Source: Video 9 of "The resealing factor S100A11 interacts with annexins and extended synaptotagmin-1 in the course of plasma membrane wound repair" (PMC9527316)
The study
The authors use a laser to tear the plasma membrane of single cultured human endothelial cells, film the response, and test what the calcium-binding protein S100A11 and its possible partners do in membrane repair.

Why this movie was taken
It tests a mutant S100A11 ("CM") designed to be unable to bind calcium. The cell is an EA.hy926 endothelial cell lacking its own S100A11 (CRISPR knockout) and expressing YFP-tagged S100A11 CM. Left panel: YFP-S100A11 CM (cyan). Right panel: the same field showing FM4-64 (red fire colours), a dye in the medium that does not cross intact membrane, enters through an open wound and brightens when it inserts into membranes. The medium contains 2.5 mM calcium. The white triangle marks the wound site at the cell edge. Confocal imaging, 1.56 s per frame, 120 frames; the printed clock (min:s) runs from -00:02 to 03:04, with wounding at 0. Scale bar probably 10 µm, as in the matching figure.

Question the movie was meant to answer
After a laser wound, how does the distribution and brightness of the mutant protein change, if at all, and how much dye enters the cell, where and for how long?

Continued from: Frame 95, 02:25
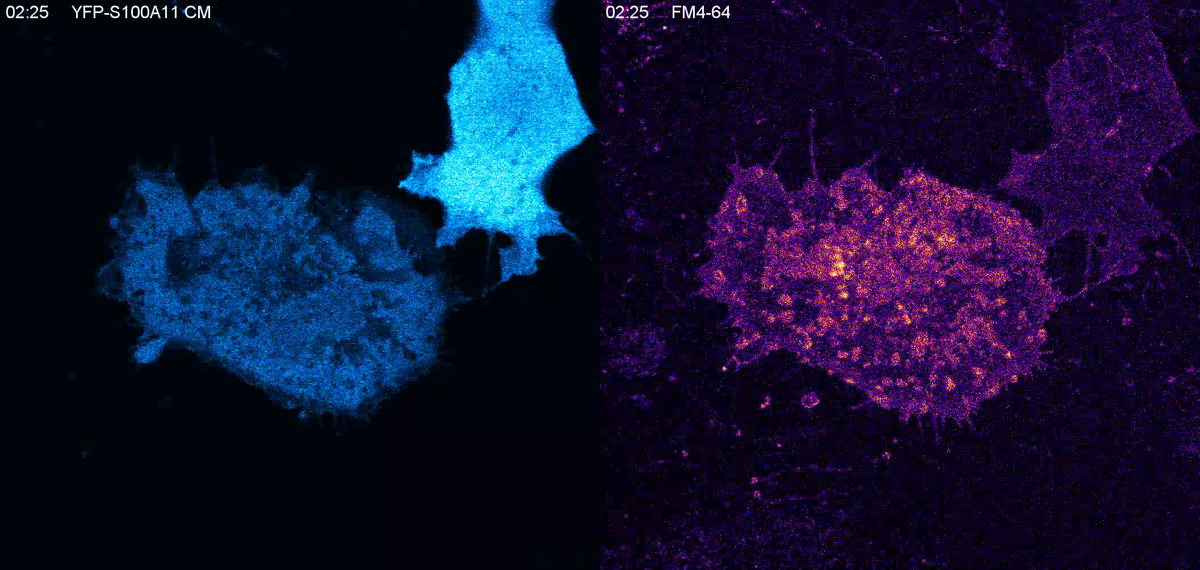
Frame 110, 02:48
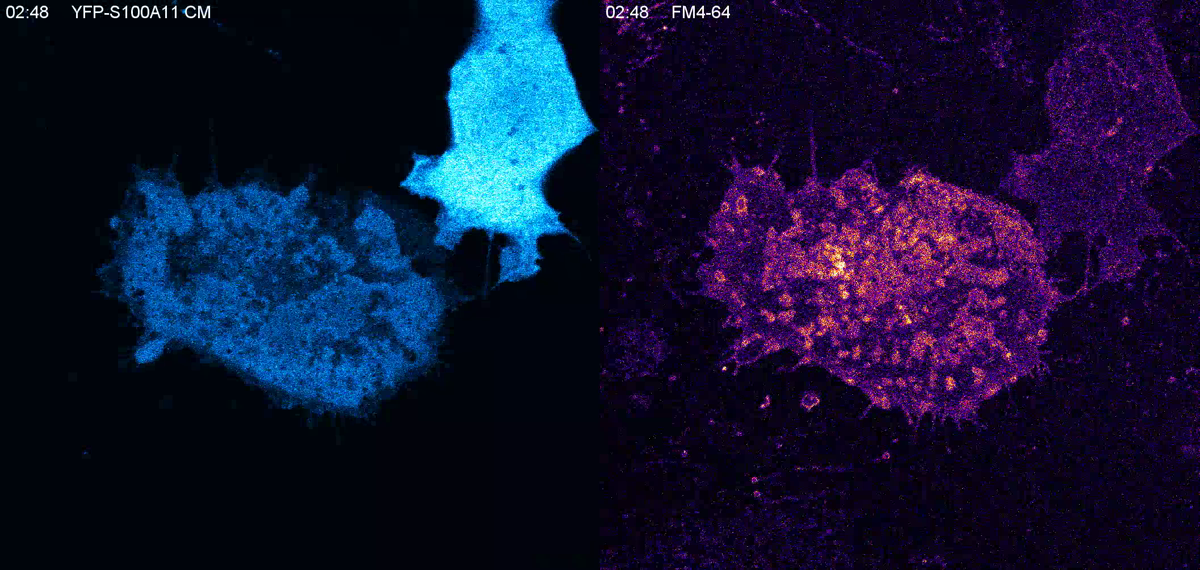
The wounded cell is close to a steady state in protein and dye content, while its internal membranes keep coarsening. Near the wound, the gaps in the mutant S100A11 signal deepen and join, leaving a curved strand of cytoplasm around one gap and a more isolated island beside it. FM4-64 spots become plumper and better separated, as expected if swollen compartments keep fusing and squeezing cytosol between them. The neighbour's texture does not sharpen over the same seconds, which argues that the coarsening belongs to the wounded cell rather than to focus.

Both cells brighten slightly together between about 02:26 and 02:46, so that step is an imaging change and not recovery. Relative to the neighbour, the mutant neither falls further nor recovers. Quenching by ions should ease if the cell resealed and restored its interior, so this fits real protein loss, or a hole that remains open; it cannot settle which. On the same comparison the dye is nearly level. The mutant still forms no cap, and the wounded margin neither retracts nor regrows.

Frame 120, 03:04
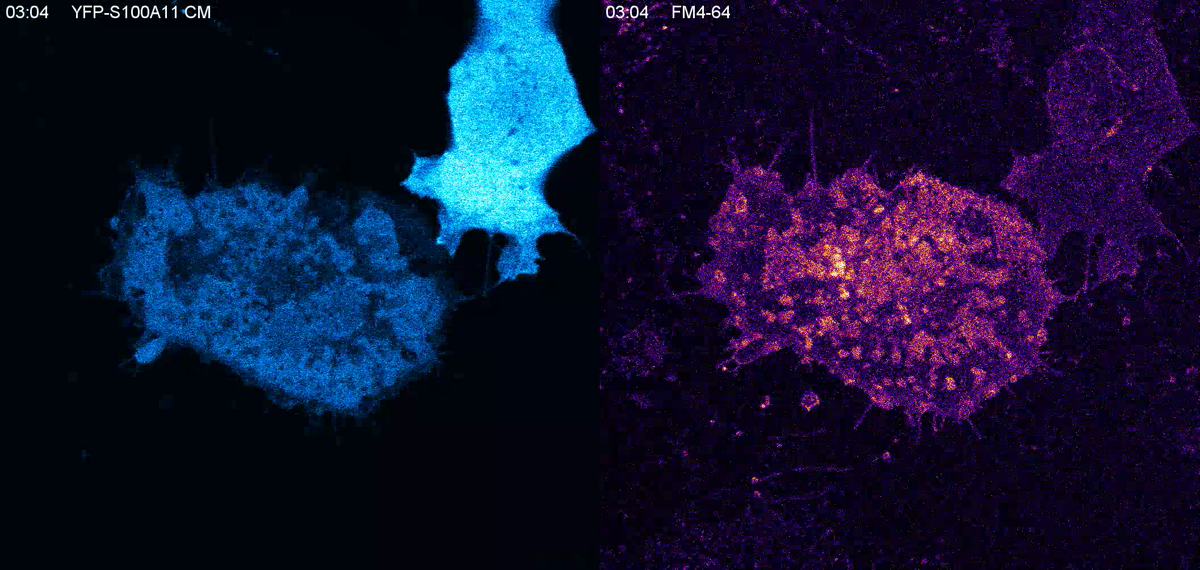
The wounded cell ends the recording near a steady state, without regaining the soluble mutant S100A11 signal it lost early. From 02:48 to 03:04 its protein holds constant and remains far below the neighbour's, while FM4-64 changes little. The gaps in the mutant signal and the swollen dye-rimmed compartments stay as coarse as they were, and the spikes around the margin persist, so the internal reorganisation has neither reversed nor led to collapse. Around the wound, a membrane-rich band roughly 100 µm² in area remains nearly empty of the mutant.

Through three minutes the mutant never gathers at the wound, as expected if recruitment requires calcium binding, though proving that needs the wild-type protein in the same assay. The long dye rise, reaching membranes cell-wide and flattening only after about 02:25, fits slow or failed repair. The early halt in protein loss suggests that the hole narrowed within the first minute, but the later dye plateau cannot distinguish a final seal from an open hole with saturated membranes.

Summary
A torn plasma membrane admits calcium, which normally activates calcium-binding repair proteins, while cytosol leaks out. Here the S100A11 mutant is diffuse before wounding. By 00:01 FM4-64 marks the torn edge and the mutant dims there; by 00:03 it is dimming across the cell. Its gradient toward the wound (00:07 to 00:12) and the bright neighbour fit drainage of soluble protein, though ion-dependent quenching may contribute. Loss is fastest in the first 25 seconds, then slows abruptly and is level by about 01:14, with much protein still inside. This suggests a hole that narrowed, or protein held back.

FM4-64 stays mostly near the wound until about 00:18, then labels membranes across the cell. From about 00:34 a marginal band at the wound empties of the mutant while filling with dye. From 00:28 to 00:51 dye-labelled membranes elsewhere become larger spots and rings, with gaps in the mutant's signal. Swelling, fusing or fragmenting organelles, driven by calcium or osmotic stress, are the likely cause; neither was measured. A second dense cluster builds up away from the wound from about 01:05. Dye keeps rising until about 02:25, and the cell stays spread through 03:04.

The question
The mutant shows no visible enrichment at the wound in any sampled frame; it falls cell-wide and does not recover (-00:02, 00:12, 00:51, 03:04). In the paper's matching movie, wild-type S100A11 condenses at the wound by 00:07 to 00:12 and disperses by about 00:18, while that cell loses only about a tenth of its signal. The contrast supports a need for calcium binding, though it compares single cells.

FM4-64 enters at the torn edge by 00:01, is densest behind it at 00:12 and 00:51, and reaches membranes throughout the cell by 02:01. Staining increases for nearly two and a half minutes. With wild-type protein, dye stays at the wound and stops rising there by about 00:28; in a knockout cell without added protein it rises for more than three minutes. Repair here is therefore slow or failed. How long dye actually enters is answered only partly: redistribution could extend the rise, and saturation could cause the plateau.

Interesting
1. The marginal band beside the wound loses most mutant signal between about 00:34 and 00:51 and then widens, from roughly 40 µm² at 00:51 to 100 µm² at the end, while remaining FM4-64-rich. Crowded membranes may displace cytosol or partly wall off the damage; thinning or detachment is also possible. I am confident of the mismatch, unsure of its cause. Volume imaging with an inert cytosolic marker, then electron microscopy of the same cell, would distinguish these.

2. Internal membranes vesiculate far from the wound. Calcium-driven ER fission, known in other cells (PMC2668765), osmotic swelling, or merging of endocytic vesicles, as reported for caveolae after wounding (PMC3776555), could drive this. I am fairly confident of the reorganisation, not of the organelle. ER, caveolin and lysosome markers, a calcium sensor, and wounding with calcium or osmolarity changed would test it.

3. Thin spikes appear around the margin, one clearly by 00:51 and many opposite the wound by 01:38, reaching beyond the pre-wound edge while the outline barely moves. That makes retraction fibres less likely than new filopodia-like projections; better focus on existing ones is not excluded. Confidence is moderate that they are new. Imaging actin and a membrane marker in z-stacks, with actin inhibitors, would help.

